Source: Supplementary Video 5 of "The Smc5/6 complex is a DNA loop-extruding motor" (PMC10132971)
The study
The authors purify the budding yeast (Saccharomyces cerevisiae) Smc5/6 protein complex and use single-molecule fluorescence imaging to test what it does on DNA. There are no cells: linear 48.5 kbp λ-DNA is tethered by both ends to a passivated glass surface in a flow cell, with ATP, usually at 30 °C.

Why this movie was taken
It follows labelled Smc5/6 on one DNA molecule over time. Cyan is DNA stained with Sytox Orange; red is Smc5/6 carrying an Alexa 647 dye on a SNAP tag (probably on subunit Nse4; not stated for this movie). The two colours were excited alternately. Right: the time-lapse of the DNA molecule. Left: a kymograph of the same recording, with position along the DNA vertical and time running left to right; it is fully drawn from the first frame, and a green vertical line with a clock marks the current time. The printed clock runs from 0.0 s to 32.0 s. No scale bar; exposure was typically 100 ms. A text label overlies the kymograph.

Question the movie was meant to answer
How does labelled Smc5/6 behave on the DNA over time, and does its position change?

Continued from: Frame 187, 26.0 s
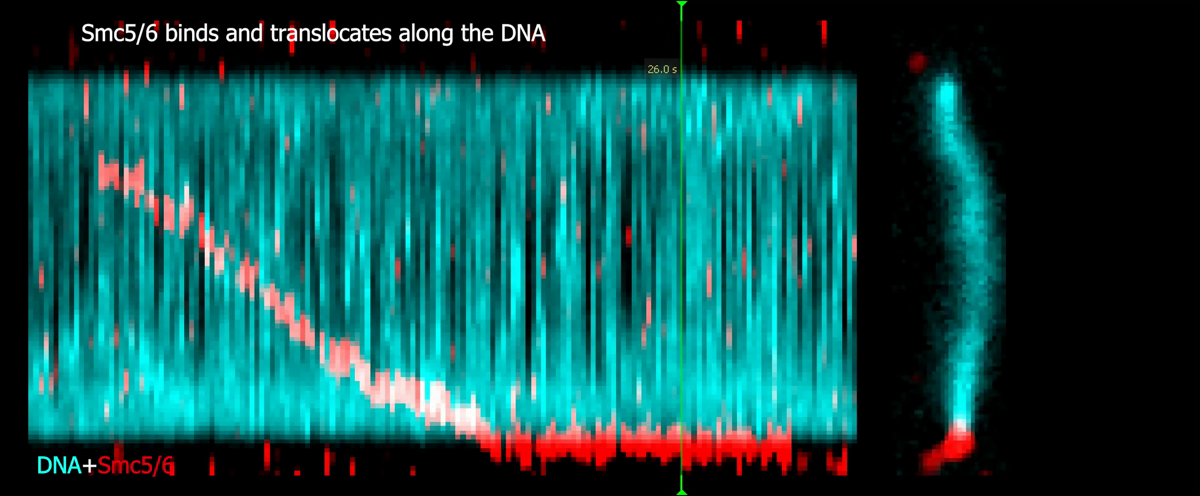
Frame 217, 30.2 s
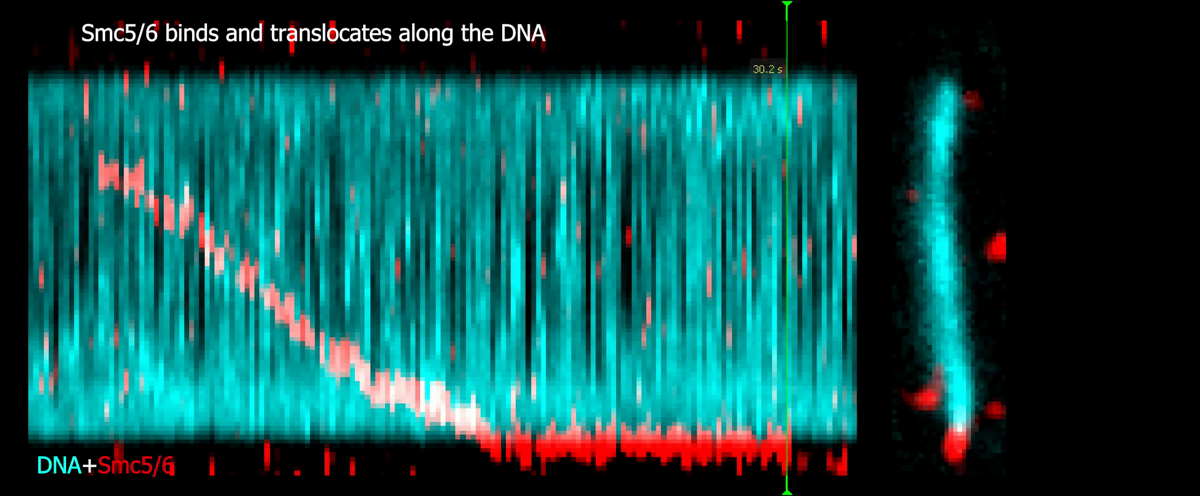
The first Smc5/6 complex still holds the far tether at 30.2 s, nearly 12 s after arriving. In the same buffer other complexes touch the DNA for under a second, mostly for a single exposure, so its grip is far more durable, although sticking to the anchor could prolong it. The sideways extension at 26.0 s is gone by 26.4 s, but signal spreads off the held complex again at 28.2, 29.2 and 30.0 s, and at 29.2 and 30.0 s it reaches the same side as at 26.0 s. No second complex therefore joins stably; a spot on the glass beside the anchor may be catching complexes briefly.

The DNA keeps its slack: it runs almost straight at 26.6 s, bends sharply about 70% of the way along at 28.0 s, then bows the other way by 28.8 s. Smc5/6 signals gather at that bend, but both bend and signals are gone by 28.8 s. Thermal bending with a chance encounter is therefore likelier than a loop held by Smc5/6, though a very brief contact between DNA segments cannot be excluded. Another signal lies at the DNA's edge near the far tether at 30.2 s, without proven binding.

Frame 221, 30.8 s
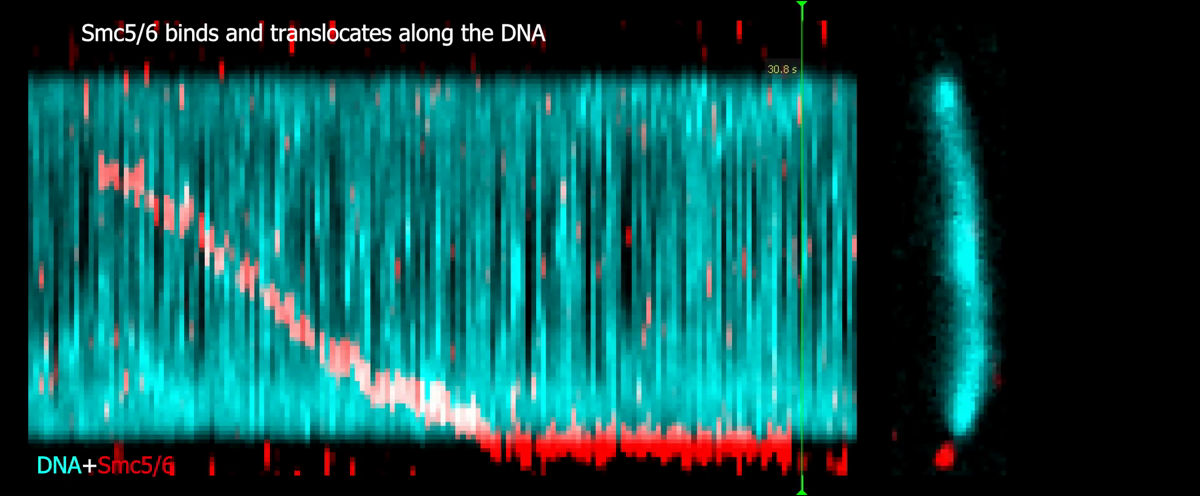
The Smc5/6 signal held at the far tether is lost in a single step: it is bright at 30.2 s and gone by 30.4 s, about 27 s after the complex landed. Such an abrupt loss is what one labelled complex would give if it let go or its dye bleached. Its earlier dark gaps lasted one exposure each, whereas now its position stays empty for three in a row, so a simple blink is less likely. The movie cannot separate release from bleaching, so the 27 s is a minimum for how long it stayed bound.

A signal appears just beyond the DNA end at 30.8 s, but it is smaller and shifted sideways, to the side where signal briefly spread at 26.0 and 30.0 s while the first complex was still in place. It is therefore probably another complex touching the glass there, although a displaced original is not fully excluded.

The DNA does not visibly lengthen or relax after the loss and bows much as before, so no large loop appears to have been released. Another Smc5/6 signal touches the DNA near the opposite tether at 30.6 s and is gone by 30.8 s, one more brief encounter.

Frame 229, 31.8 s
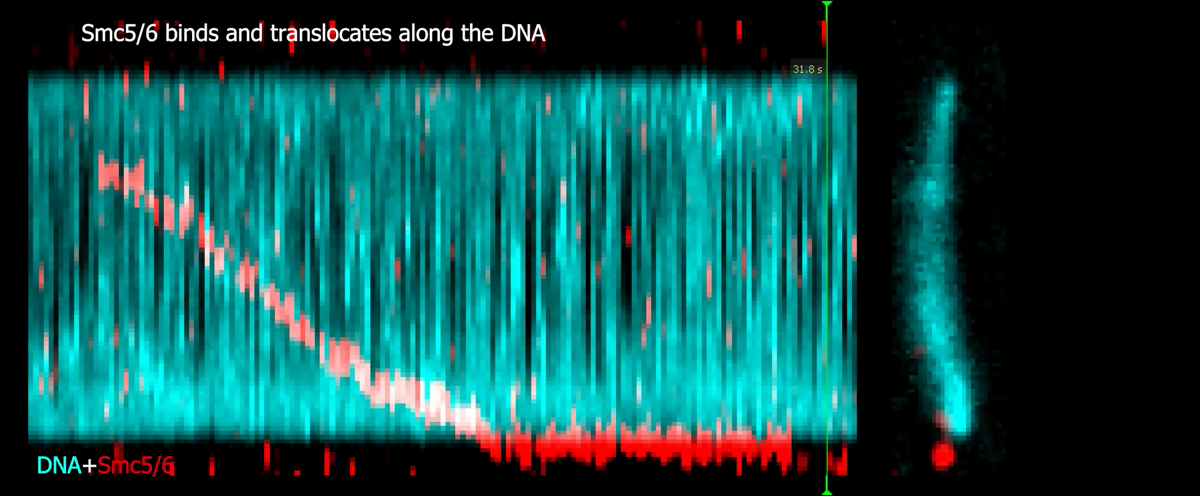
The DNA carries no lasting Smc5/6 along its length after the tracked signal is lost, and still swings freely: it bows to one side at 31.2 s, blurs along its middle at 31.4 s and bows the other way by 31.8 s. This motion resembles that seen while the complex was held, again arguing that no large loop had been stored.

An Smc5/6 signal reappears just beyond the far tether at 31.8 s, after being absent or very faint there from 31.0 to 31.6 s, on the same side of the anchor as the signal at 30.8 s. It lies several percent of the DNA's length away from where the travelling complex was held, while that position stays empty. A separate complex stuck to the glass with a blinking dye, or a sticky site near the anchor that catches one complex after another, is therefore more likely than a return of the original, though a shifted attachment cannot be ruled out.

A large Smc5/6 signal next to the opposite tether at 31.6 s is gone by 31.8 s, so it did not begin a second journey.

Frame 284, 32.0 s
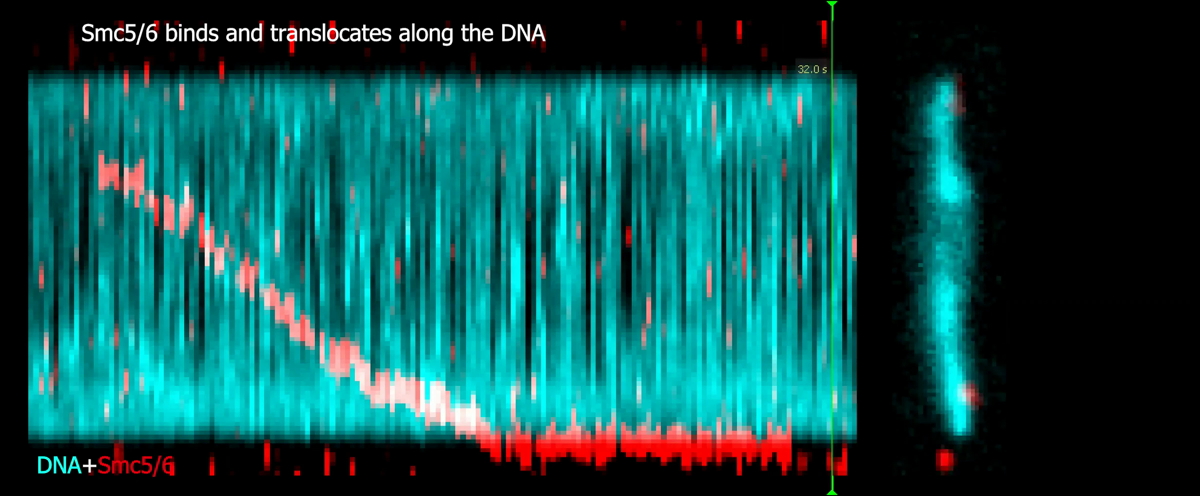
No Smc5/6 complex replaces the one that travelled. Other complexes still only touch the DNA: at 32.0 s faint signals lie at its edge near the opposite tether and about 88% of the way along, and both are gone by 32.2 s. A DNA patch about 30% of the way along brightens at 32.0 s with no labelled complex on it and then spreads out, so slack DNA can bunch without Smc5/6 holding a loop.

The signal just beyond the far tether shrinks at 32.0 s, is bright again at 32.4 s and is gone by 32.6 s, always displaced from where the travelling complex was held. That favours a blinking or loosely stuck complex near the anchor over renewed DNA binding. The recording ends at 33.0 s with no new track; the final frames replay the same molecule at a faster pace and add no new events.

Overall, one Smc5/6 signal crossed about three quarters of the DNA in about 15.5 s, averaging roughly 2.4 kb per second if stretching is even, without sustained reversal or a visible growing loop. That supports directed translocation, probably ATP-driven, though this single trace tests neither ATP dependence nor complex number.

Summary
Smc5/6 is a ring-shaped SMC ATPase whose ATP cycle changes its shape and its grip on DNA. Here it meets one slack, naked λ-DNA tethered at both ends. A labelled complex lands at 2.8 s, roughly a quarter of the way along, and stays near there for about 1.5 s. It then travels toward the far tether, passing the midpoint at about 8 s, two-thirds by 10.4 s and nine-tenths by 16.0 s. It arrives at about 18.4 s, averaging roughly 2.4 kb per second if stretching is even, with halts at about 5–6.4 s and 11.6–13.0 s but no sustained reversal. Its label goes dark for single exposures and returns on the same path, which fits blinking. No growing DNA cluster accompanies it, and the DNA still bows widely at 24.0 and 26.0 s, so no large loop has visibly taken up the slack. The complex stays at the end until its signal vanishes between 30.2 and 30.4 s, probably by release or bleaching. A signal that flickers beside the anchor afterwards lies at a different spot and is probably another complex on the glass. Other complexes make only brief contacts, and none begins a second journey before the recording ends at 33.0 s; the last frames are a faster replay.

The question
Yes, its position changes: the labelled Smc5/6 binds, moves in one direction along most of the remaining DNA, then stops at the tether. The movie answers this clearly for this molecule. The frames at 5.0, 10.4, 16.0 and 18.4 s show the travel, those at 24.0 and 26.0 s show the stop, and the kymograph track links them. Random sliding would make squared displacement grow in proportion to time; here it grows roughly as time squared from 1 to 10 s, as steady directed motion should.

The mechanism is answered only partly. There is no ATP-free control, the number of complexes is not measured, and one trace cannot show how typical this is. A small or short-lived loop could also escape detection.

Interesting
First, Smc5/6 travels without visibly looping DNA that is slack enough to loop, so high tension is unlikely to be the reason. Averaged over 2–3 s stretches, DNA brightness at the moving complex stays within about 1.2-fold of normal and does not build up, whereas in a loop-forming recording from the same study (Supplementary Video 4) it rises more than twofold and stays high. Perhaps one complex only walks, while loop growth needs a second. That fits a review in which Nse5/6 lowers both Smc5/6 dimerization and loop initiation (PMC13167486), but complex number is not measured here. I am fairly sure no large loop forms; the explanation is not tested by this movie. Counting bleaching steps in moving and looping complexes would test it.

Second, nearly all other contacts end within a single exposure, whereas one complex holds for at least 27 s. Landing may be followed by a slower loading step, such as DNA entering the ring. The contrast in dwell times is clear. The 1.5 s lag before travel rests on one event, and the complex halts for about as long twice later, so the lag may be only another pause. ATPase mutants and crosslinked ring gates could be compared.

Third, the complex stays at the tether for almost 12 s without reversing. A ring may be blocked by the anchor: in other work Smc5/6 stays on DNA tethered at both ends but leaves at a free end (PMC9756111). It may also stick to the anchor; I cannot tell which. DNA roadblocks placed away from the surface, and high-salt washes, would help separate these.

